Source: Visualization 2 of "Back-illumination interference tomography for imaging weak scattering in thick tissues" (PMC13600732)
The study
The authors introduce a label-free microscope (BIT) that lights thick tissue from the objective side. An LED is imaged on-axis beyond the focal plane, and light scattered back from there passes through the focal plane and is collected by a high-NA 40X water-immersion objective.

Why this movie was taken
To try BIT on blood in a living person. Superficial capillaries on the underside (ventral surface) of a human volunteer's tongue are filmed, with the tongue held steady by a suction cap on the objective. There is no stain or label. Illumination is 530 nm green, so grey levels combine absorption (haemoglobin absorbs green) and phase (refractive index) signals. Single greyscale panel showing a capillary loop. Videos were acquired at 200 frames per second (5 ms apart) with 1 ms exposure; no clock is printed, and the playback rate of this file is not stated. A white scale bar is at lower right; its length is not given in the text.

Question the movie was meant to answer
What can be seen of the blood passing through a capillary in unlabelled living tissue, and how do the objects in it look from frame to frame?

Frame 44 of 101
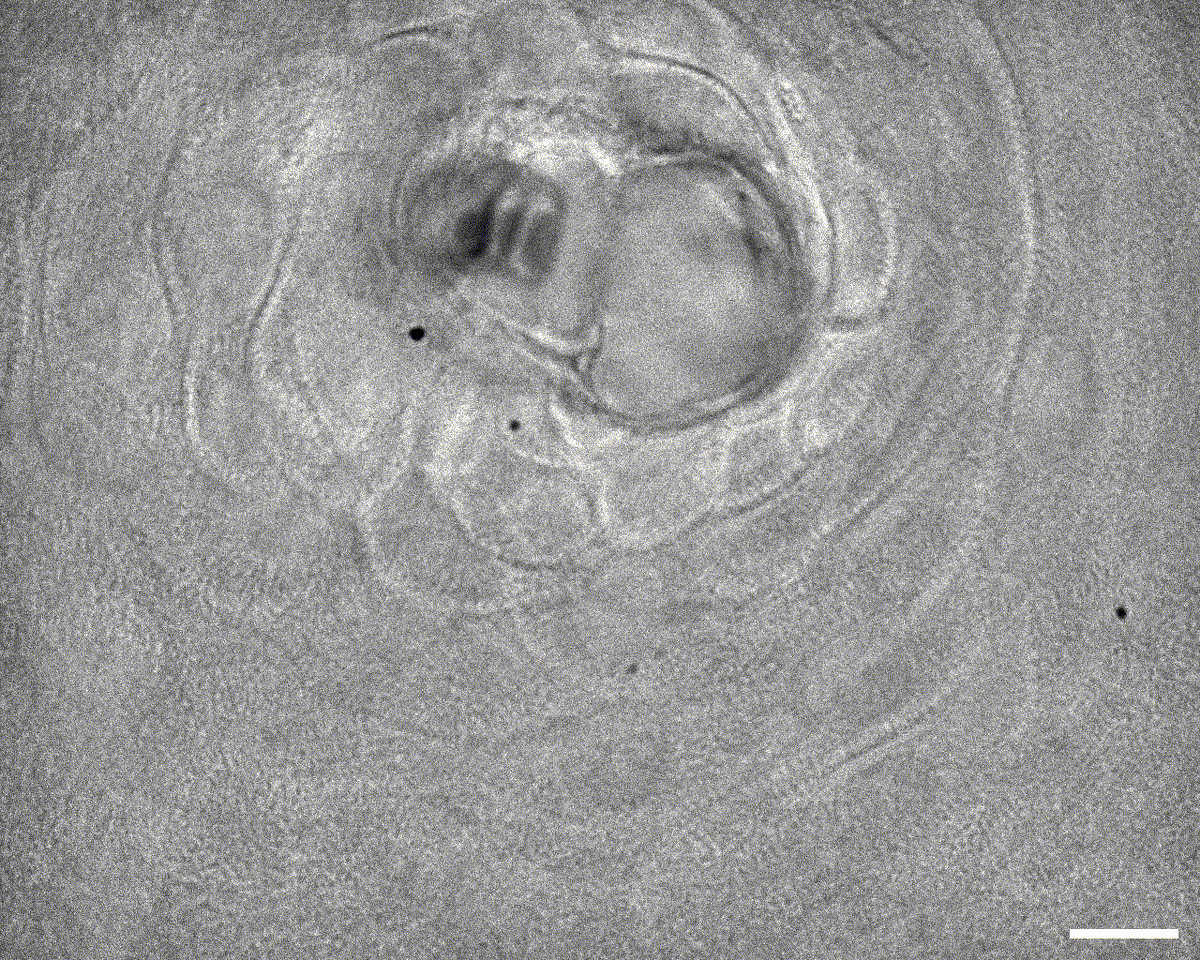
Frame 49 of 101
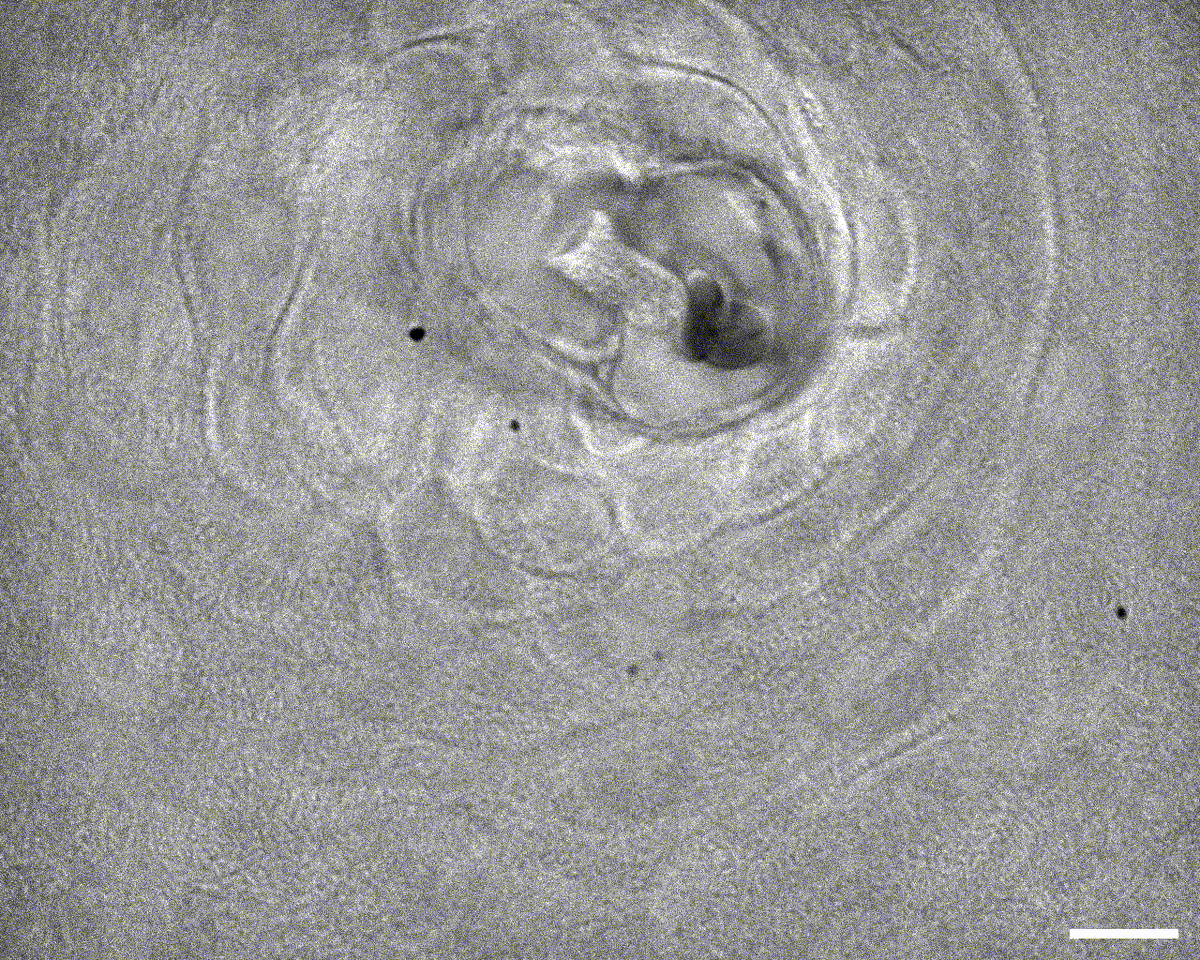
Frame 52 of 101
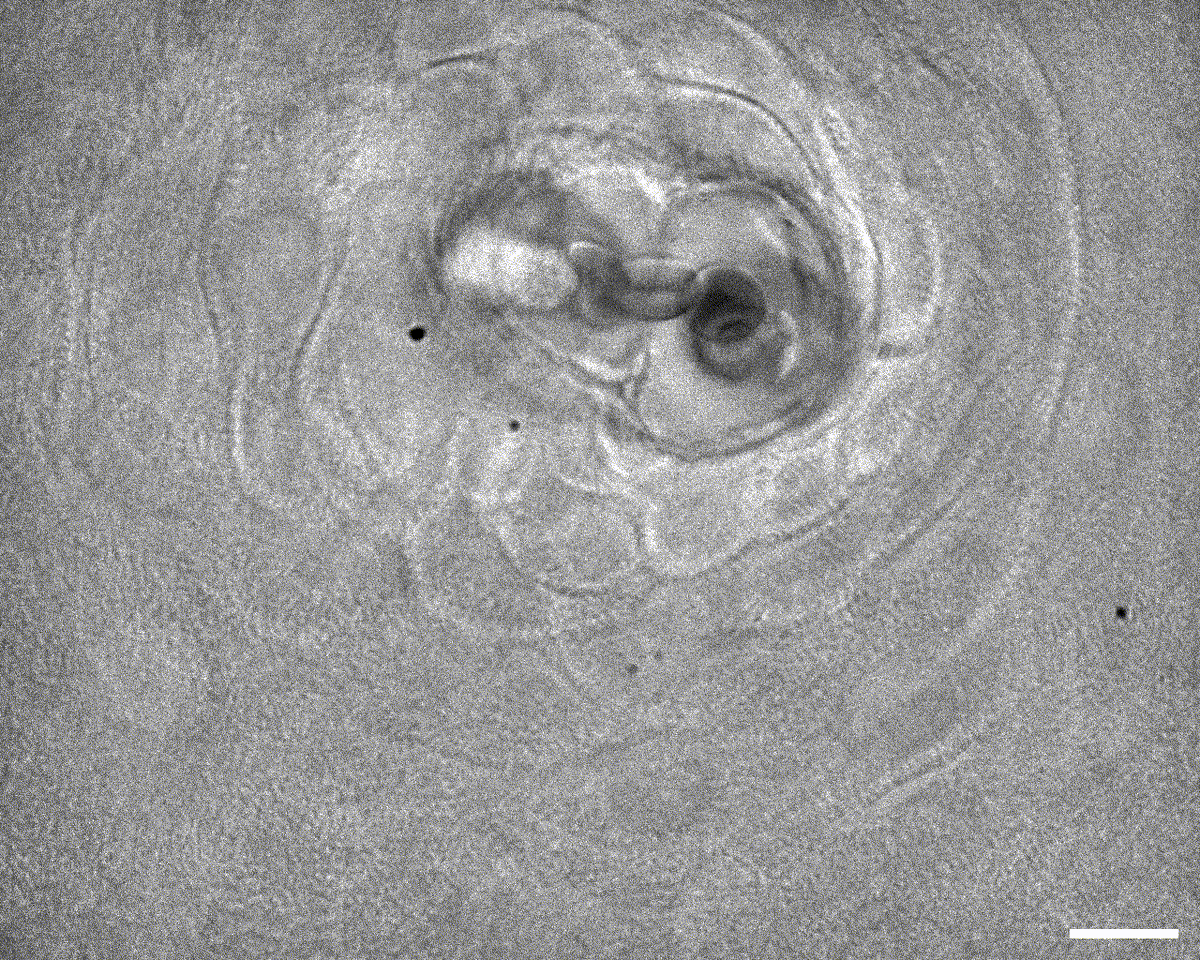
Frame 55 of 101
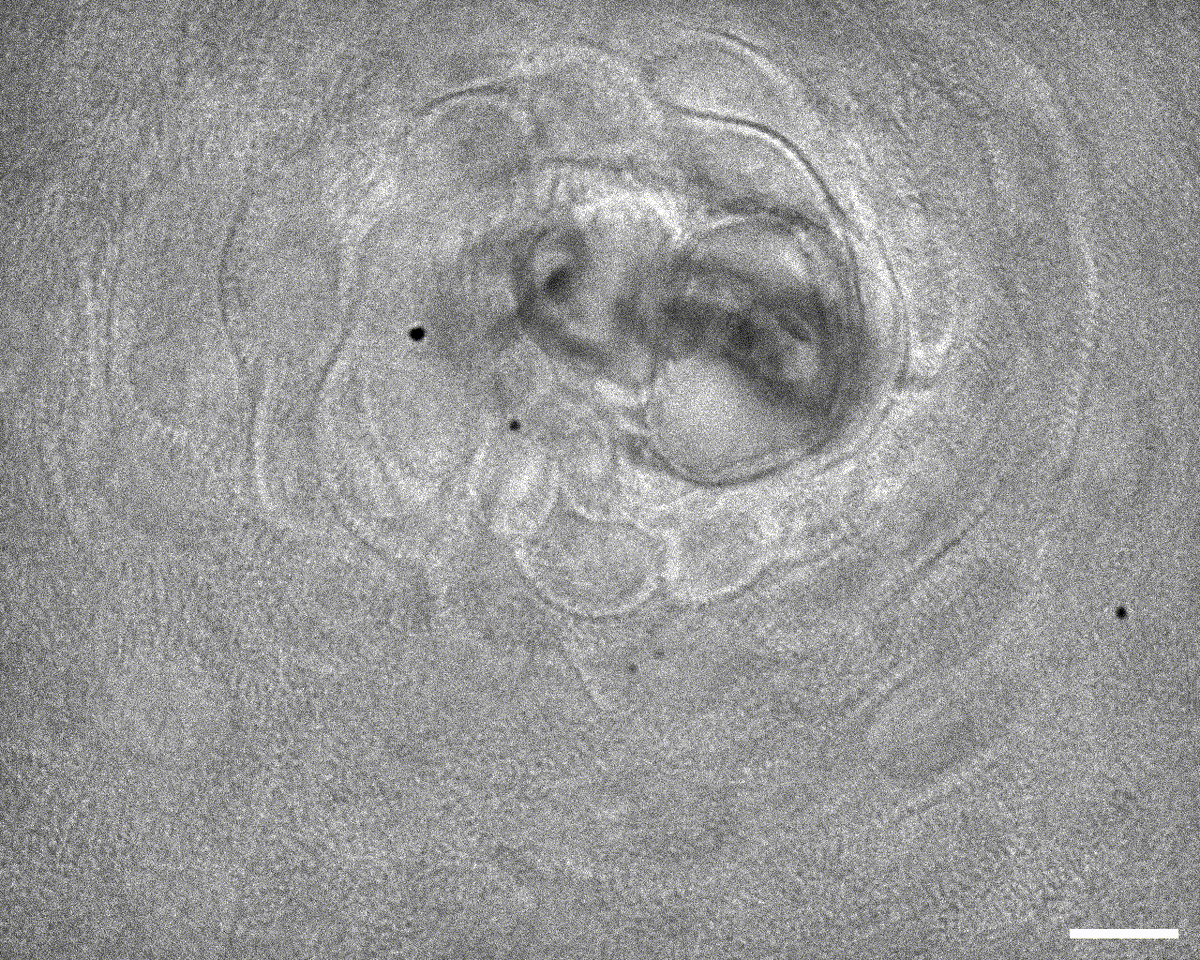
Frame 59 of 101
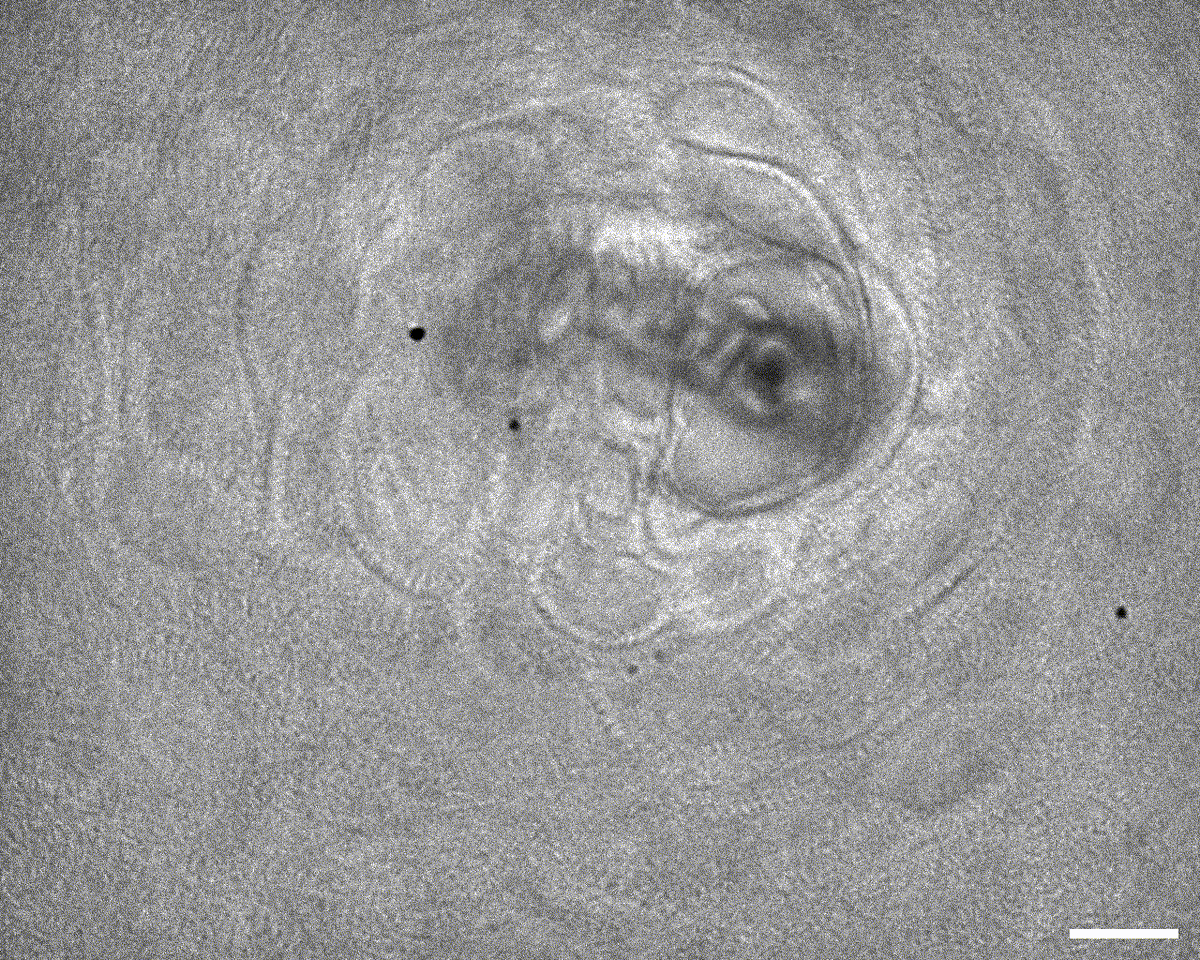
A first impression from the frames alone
The red-cell stream uses only part of a much wider two-lobed space, and a few cells enter the unused part. Frames: the packed red-cell column is much narrower than the rounded profiles around it, and the pale flanks stay empty through dozens of views. When the column is interrupted (frames 43-46 and 86-89), each profile becomes one smooth pale chamber and no narrow capillary wall appears along the emptied path. The first leukocyte's rounded end extends into the lower pocket (frame 46). After the second leukocyte, one red cell edges into the lower pocket (about frames 95-96) and another lies well above the others (frame 98). Established: plasma-rich layers and an endothelial surface layer keep red cells off the wall in microvessels, but a flank as wide as a red cell would be large for a capillary. Inference: the flanks may be plasma-filled lumen, limb lumens seen nearly end-on below a narrower crest, swollen endothelium, or papilla tissue overlapping the cells at another depth. The true lumen is unresolved, and the obvious outline could be mistaken for either the vessel or its surroundings.

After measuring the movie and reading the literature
Blood stream crosses a wider tissue outline
In one living tongue capillary, the pale two-lobed space around the red-cell stream is most likely the tissue knob that holds the vessel rather than unused vessel interior; the loosely packed red cells fit a tube of nearly constant width, but one leukocyte reached about 1 to 3 micrometres beyond it.

A capillary loop under a human tongue seems to run through a pale two-lobed space much wider than its red-cell column. Is that space unused lumen, and do cells enter it? No focal stack or plasma tracer exists, so depth is inferred, from one loop in one person.

The width difference is real. Lobes are about 170-190 px wide and 170-270 px tall; the stream is 57-79 px thick and regularly covers under half of either lobe. In both interruptions of the column (2 of 2) the lobes look smooth, with no inner wall. But much of the lobe area is darkened at some time by cells or haze.

Visualization 1, evidently the same loop, is the best control. Over 75 frames its stream cells fill a tube 104 +- 3 px wide (about 10 um if the bar is 10 um, assumed). The flanks carry a fixed fibrous pattern as reproducible as epithelium (0.81-0.86 against 0.84; stream 0.33). No dark cell lay clear of the tube in 75 frames at the strict threshold, where a planted cell was found 19 of 19 times; a looser threshold gave unresolved patches in 7.

The line dividing the lobes shows in 23 of 24 frames 43-66 but 3 of 10 frames 73-82, where red cells are sharpest. Single-frame counts elsewhere are weaker (3 of 11 in frames 91-101), so this is supporting evidence only. Cells cross the line freely.

Stray cells give the main counter-evidence. Against the other movie's tube, 6 of 8 frames after the second leukocyte exceed it by 9-19 px, against 0 of 17 packed frames 67-83. Yet within single frames, where registration does not matter, these cells spread no wider than in Visualization 1 (maximum 114 and 133 px against 145 and 136), so a small shift of the tube could suffice. One of two leukocytes is harder to dismiss: its end lies 15 px outside, or 27-36 px after correcting measured misalignment. That is up to 3 um, short of the lobe outline, in the worst-aligned frames.

The likeliest reading is a roughly 10 um capillary inside a papilla, its tissue borders seen in projection, perhaps with a slightly wider bend. A lumen filling the lobes is disfavoured, not excluded. Which tissue forms the lobes is untested.

The source text reports the loop's depth excursion and plasma gap, not these outlines; Fig. 4's image was unavailable. Vessels inside papillae are well described. This is ordinary anatomy, and a warning against taking the conspicuous outline for the lumen.

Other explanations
(a) Most of the lobes are plasma-filled lumen, red cells keeping to a core: about 6%. For: smooth chambers when emptied, no inner wall seen, leukocyte end in the pocket. Against: near-constant tube width, fixed flank texture, spread not larger when cells are loosely packed; flanks of several um exceed the 1.86 um perfused boundary region in PMC9122854.

(b) Lumen locally widens at the right bend, the rest of the lobe being tissue: about 12%. For: leukocyte excess of 15-36 px in 1 of 2 leukocytes; tube widens to 129 px there. Against: registration is worst in exactly those frames (12-18 px); the second leukocyte (frame 89) lies within the outline by eye.

(c) Lobes are the two limbs of the loop seen end-on below the crest: about 5%. For: paper says the vessel runs towards and away from the surface. Against: the right-end dark disc is about 110 px, far smaller than the 190 x 266 px lobe.

(d) Swollen endothelium or thick surface layer: about 4%. For: would fill a pale zone. Against: asymmetric zone with fixed fibres outside the tube.

(e) Width difference is blur or registration artefact: about 1%. Against: plain in single unregistered frames of both movies.

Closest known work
Nearest: PMC3775404 (opened), reflectance confocal imaging of healthy lip mucosa: papillae ringed by small basal cells with erythrocytes moving in vessels inside. Same: vessel within a papilla. Differs: papilla and vessel diameters reported there are larger; no individual-cell phase contrast.
PMC5430894 (opened): papilla borders and capillary loops inside them, perpendicular to forearm skin. Differs: skin, laser scanning.
PMC8930873 (opened): intrapapillary capillary loops in laryngeal/hypopharyngeal mucosa, benign mean 25.1 um. Differs: fluorescein, largest loop diameter rather than cell stream.
PMC5871877 (opened): a leukocyte filling a nailfold capillary leaves a red-cell gap downstream. Differs: surrounding tissue not examined in passages read.
PMC9122854 (opened): sublingual perfused boundary region 1.86 um in 5-25 um vessels.
PMC10587353 (opened): label-free leukocytes in lip vessels; no papilla analysis in passages read.
PMC7766602 (opened): pale perivascular zone around nailfold capillaries is tissue.
Left as new: at most, one leukocyte's small excursion at the bend.

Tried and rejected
- My first estimate that strays lie 0-1.4 um outside the tube (5 hand points) was too low: masks and measured misalignment give up to about 2 um for red cells and 3.3 um for one leukocyte.
- Outline and wedge sharpness against red-cell sharpness: no correlation (rho 0.19, 0.06).
- Edge percentiles in Visualization 1 were contaminated by fixed tissue lines; replaced by stream-connected masks. Those miss detached cells, so a separate stray-cell search with a planted-cell control was run.
- Dark-pixel count outside the outline: confounded, as cell-empty frames 44-45 scored among the highest.
- Automatic leukocyte dimensions: broken outlines, not used.
- Path against flank grain in empty frames: similar in frame 44, upper flank rougher in 86 and 89; not decisive. In-movie flank texture is mixed: r 0.85-0.94 in the right flanks, 0.43 and 0.11 in the left-lower flank in frames 67-85 and 86-101.

